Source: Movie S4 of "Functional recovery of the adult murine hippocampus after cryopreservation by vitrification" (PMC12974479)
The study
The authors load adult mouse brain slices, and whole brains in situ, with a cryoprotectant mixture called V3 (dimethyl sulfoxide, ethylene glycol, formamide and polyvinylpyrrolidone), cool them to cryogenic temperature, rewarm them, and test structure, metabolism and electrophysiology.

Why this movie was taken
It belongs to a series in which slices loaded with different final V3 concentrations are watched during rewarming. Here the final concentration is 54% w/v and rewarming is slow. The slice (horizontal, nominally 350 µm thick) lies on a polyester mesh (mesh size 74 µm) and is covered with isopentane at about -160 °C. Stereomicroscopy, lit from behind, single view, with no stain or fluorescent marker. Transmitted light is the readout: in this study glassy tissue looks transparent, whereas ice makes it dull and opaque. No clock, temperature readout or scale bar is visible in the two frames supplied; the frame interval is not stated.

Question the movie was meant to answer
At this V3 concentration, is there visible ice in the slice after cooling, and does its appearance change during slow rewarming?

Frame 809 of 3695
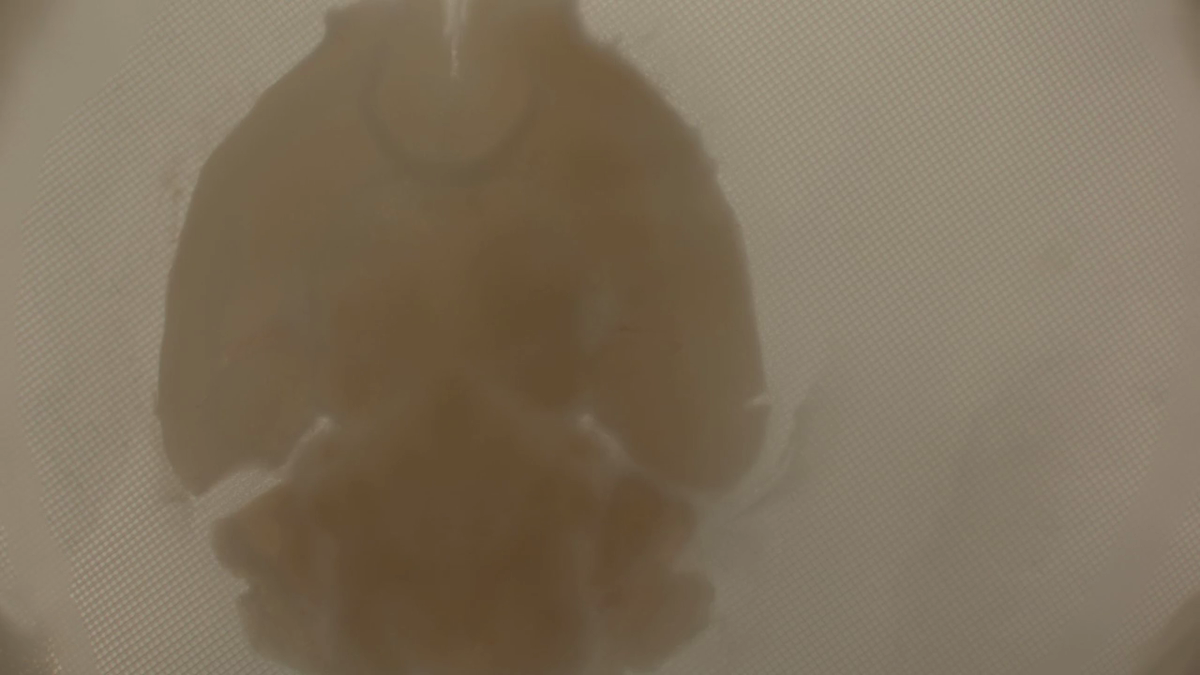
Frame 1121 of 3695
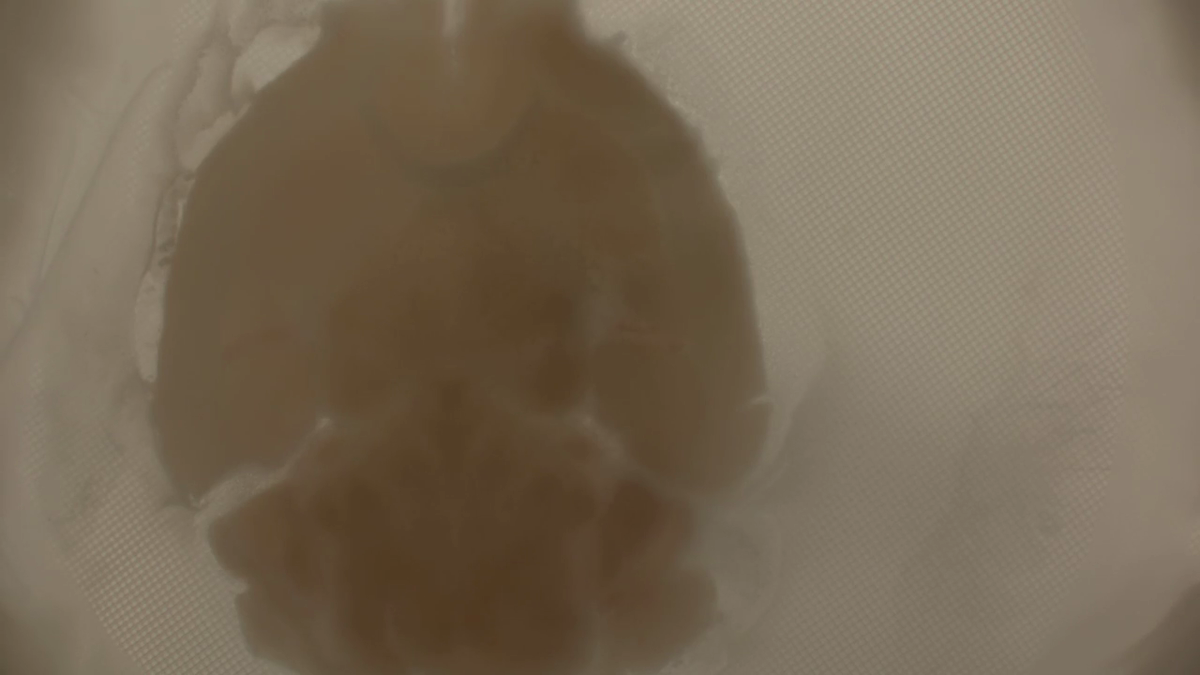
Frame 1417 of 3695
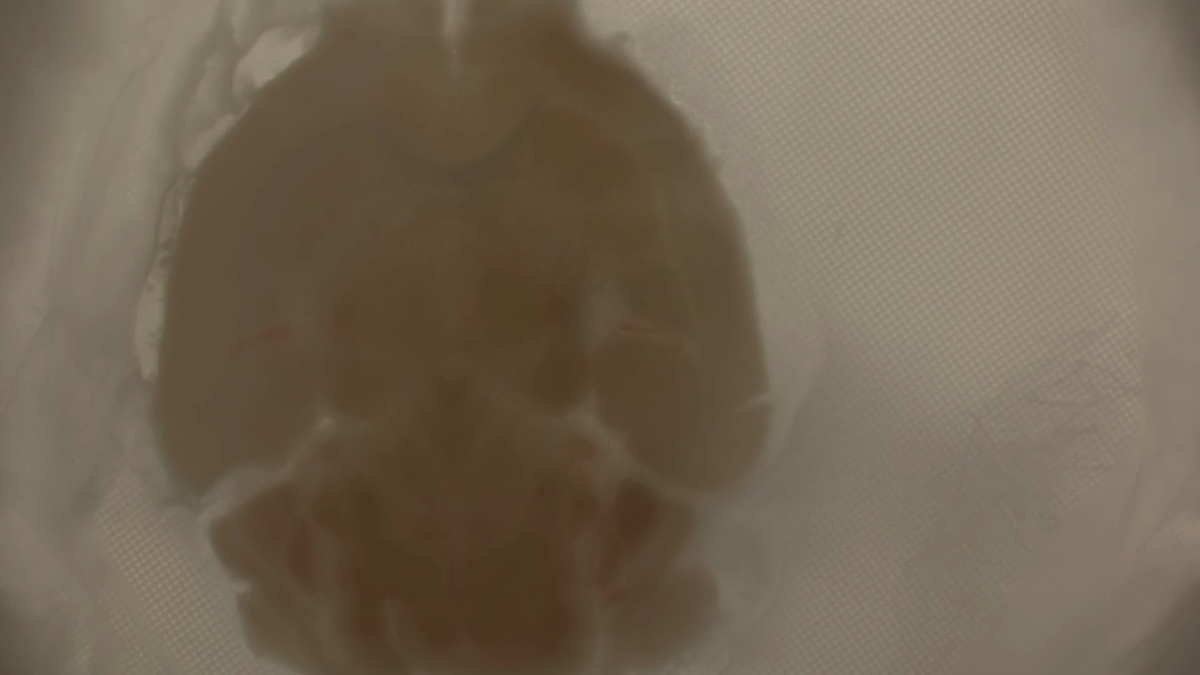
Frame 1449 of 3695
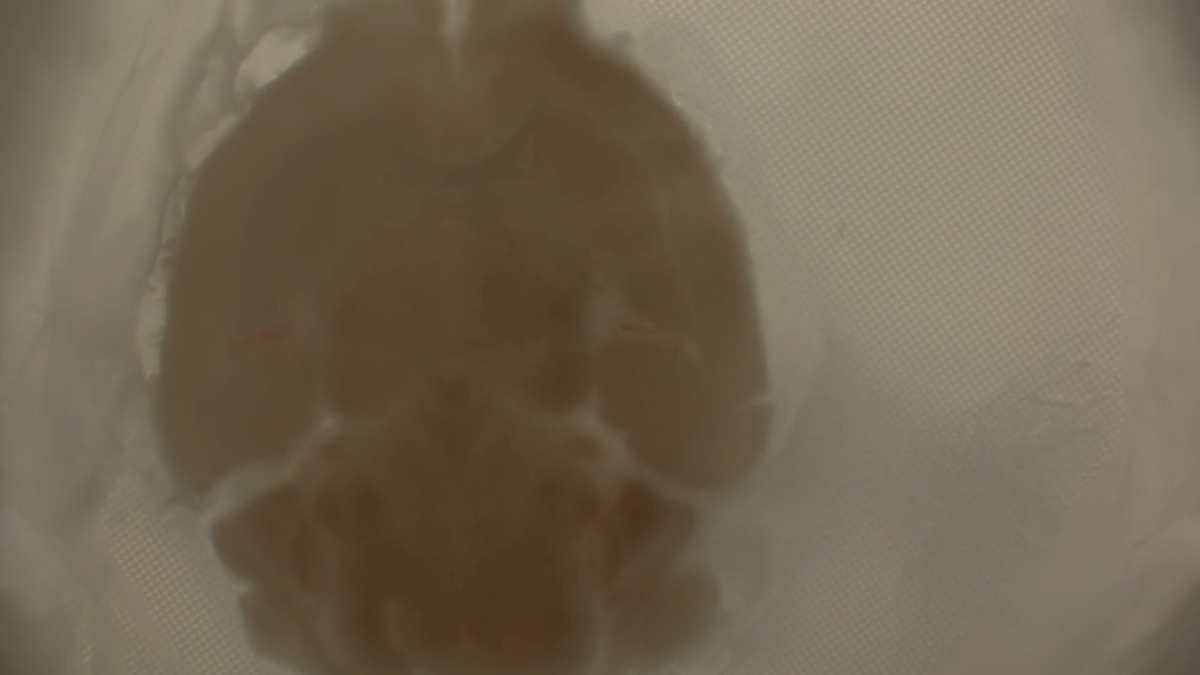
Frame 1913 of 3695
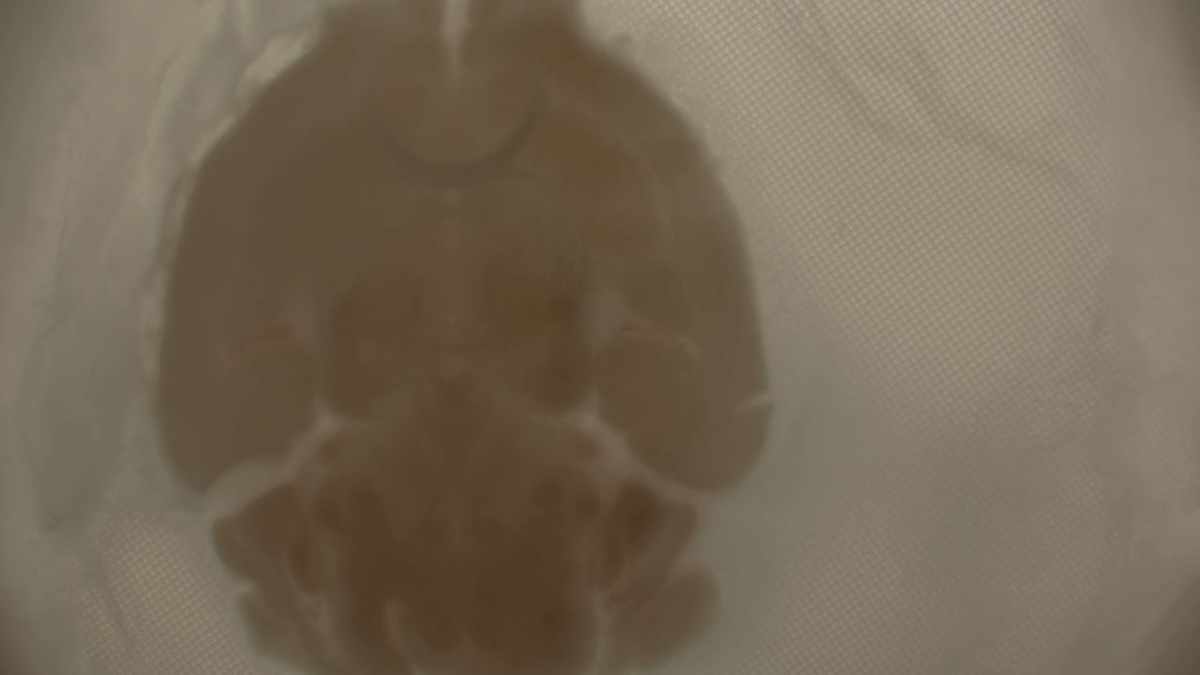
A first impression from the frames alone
The smooth hemisphere lags in both dulling and clearing, which favours a temperature difference over a V3 difference. Seen: the flecked hemisphere and central brain dull from about frame 450 and the smooth cortex about 100 frames later. The centre is darkest near 1370 and the smooth cortex near 1600. The smooth cortex is still behind at 3162-3217, then evens out. Established: more cryoprotectant raises resistance to devitrification and lowers the melting point, so a V3-rich hemisphere should dull later but clear earlier. Inference: a lag with the same sign at both ends is what a cooler hemisphere would show. A concentration difference alone would not give it. The ice probably present on the flecked side after cooling then needs its own cause, such as local nucleation or cooling history. The notes left seeding, concentration and warmth undecided; the order of events can partly separate them.

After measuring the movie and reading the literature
Smooth half-brain ices later, finishes melting nearly together
In one slowly rewarmed mouse brain slice, the half without visible ice flecks clouds over about 120 movie frames later than the flecked half. Both halves become fully clear at almost the same time, so the delay alone cannot tell whether one half was cooler, held more antifreeze or contained fewer ice seeds.

The claim needs one thing above all: the smooth half must still lag when melting ends. In this slice it does not. Time to reach 98% of final transmission differs by +7 frames (-7..36), with 83 of 156 lateral pairs positive. No temperature, concentration or rotation test exists, so the cause is untested.

Tissue with too little cryoprotectant for slow warming crystallizes as it warms, turns dull, then clears as ice melts. The first reader saw one half lag in both phases and argued that it was cooler, since a V3-rich half would dull later but clear earlier.

The dulling lag is real: +119 frames at onset, in 156 of 156 lateral pairs of one slice, and a minimum near 1620-1670 rather than 1350. The clearing lag is small. Lateral cortex is behind by 56 and 31 frames at 90 and 95% of final transmission (113 and 114 of 156 pairs), medial tissue is not, and the smooth-side hippocampus and thalamus finish slightly first. Larger mid-clearing lags come partly from scaling to unequal depths and overlap a left-sided veil at 1000-2700. Four registration choices leave this unchanged.

Other movies help and hurt. In S5 and S6 dulling sweeps across as a nearly linear front, and lateral cortex lags with one sign at both ends in 2 of 2: 203 and 98 frames at onset, 56 and 133 at finish. This fits uneven warming, though uneven loading plus nucleation cannot be dismissed. It also shows that the method can find a finish lag, which makes its near absence in S4 meaningful. S3 leads on its flecked side, opposite to S4, but its frontal finish is reversed. S2 has no onset lag.

So for S4 a large V3 excess acting alone in the smooth half is disfavoured, because its lateral cortex never finishes ahead. A cooler half is not demonstrated. I put fading uneven warming, helped by cooling-phase ice, at about 40%, and cooling-phase ice alone at about 35%; a balanced V3 and temperature mixture remains possible.

The source paper reports cooling and rewarming crystallization and shows side-to-side differences (Figs. S2, S3); I found no timing of the halves. Growth of earlier ice and fresh devitrification are both recognised (PMC7498039). What is left is a timing detail in one slice and a caution: dulling order alone is not a map of temperature.

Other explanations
1. Ice and nuclei left from cooling set the timing; temperature and V3 equal (about 35%). For: the flecked, already duller half leads in 2 of 2 slices with one flecked half (S4, S3), on opposite image sides; predicts the near-equal finish seen in S4. Against: S5 has a strong front without unequal starting clarity; within S4 the starting-opacity difference predicts the onset difference weakly (r 0.29); in S3 lateral finish differs.

2. V3-rich smooth half, alone or balanced by being cooler (about 15%). For: later and shallower dulling; smooth-side hippocampus and thalamus kinks about 40-55 frames earlier; a brief 65% V3 dip before cooling (Fig. S3 legend) could load unevenly. Against: at 98%, lateral cortex does not finish ahead (+7) and at 90-95% it is behind. A mixture of slightly more V3 and slightly cooler tissue could cancel at the end and is not excluded.

3. Optical or scaling effect as main cause (about 10%): left veil, tilt, thickness, focus, own-range scaling. For: veil 1000-2700 overlaps the late minimum and slow early clearing; lag is 0 at 80% of final when depth is not scaled out. Against: onset lag precedes the veil and is in 156 of 156 lateral pairs.

Also, mid-clearing reflects crystal coarsening and depth of opacity as well as melting, so its lag is not a thermometer (established plus inference).

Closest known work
Nearest: PMC12974479 (source, opened). Same slices; reports cooling ice, transient rewarming opacity and side-to-side examples. Left as new: only the timing of the two halves and the near loss of the lag at the end of melting, in one slice.
PMC7498039 (opened, passages): rewarming-phase crystallization covers both devitrification and growth of ice formed on cooling, the distinction at issue; bulk cryoprotectants.
PMC4376522 (opened, passages): ice appears on warming just above the glass transition though none formed on cooling; bulk solution.
PMC12821208 (opened, passages): liver slices, transparent versus opaque as an ice test; no regional order.
PMC9164386, PMC8498880, PMC10256770 (search abstracts only): slow or non-uniform warming causes ice or cracking in organs.

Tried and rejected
Mesh texture through tissue as an independent scattering measure: noisy and fleck-dominated. Automatic alignment failed in S3 and S6 and gave spurious steps in S5; those maps discarded. S3 early-clearing and minimum values not used (repositioning near 1860 and 2340); S2 clearing order not used (veil, overshoot). Whole-slice correlation of onset with finish (-0.63) looked like a V3 signature but was -0.16 in the interior. The realignment in a check was a no-op; a check redid it four ways with the same outcome. Edge checks did not settle the true shift, so a range is reported.

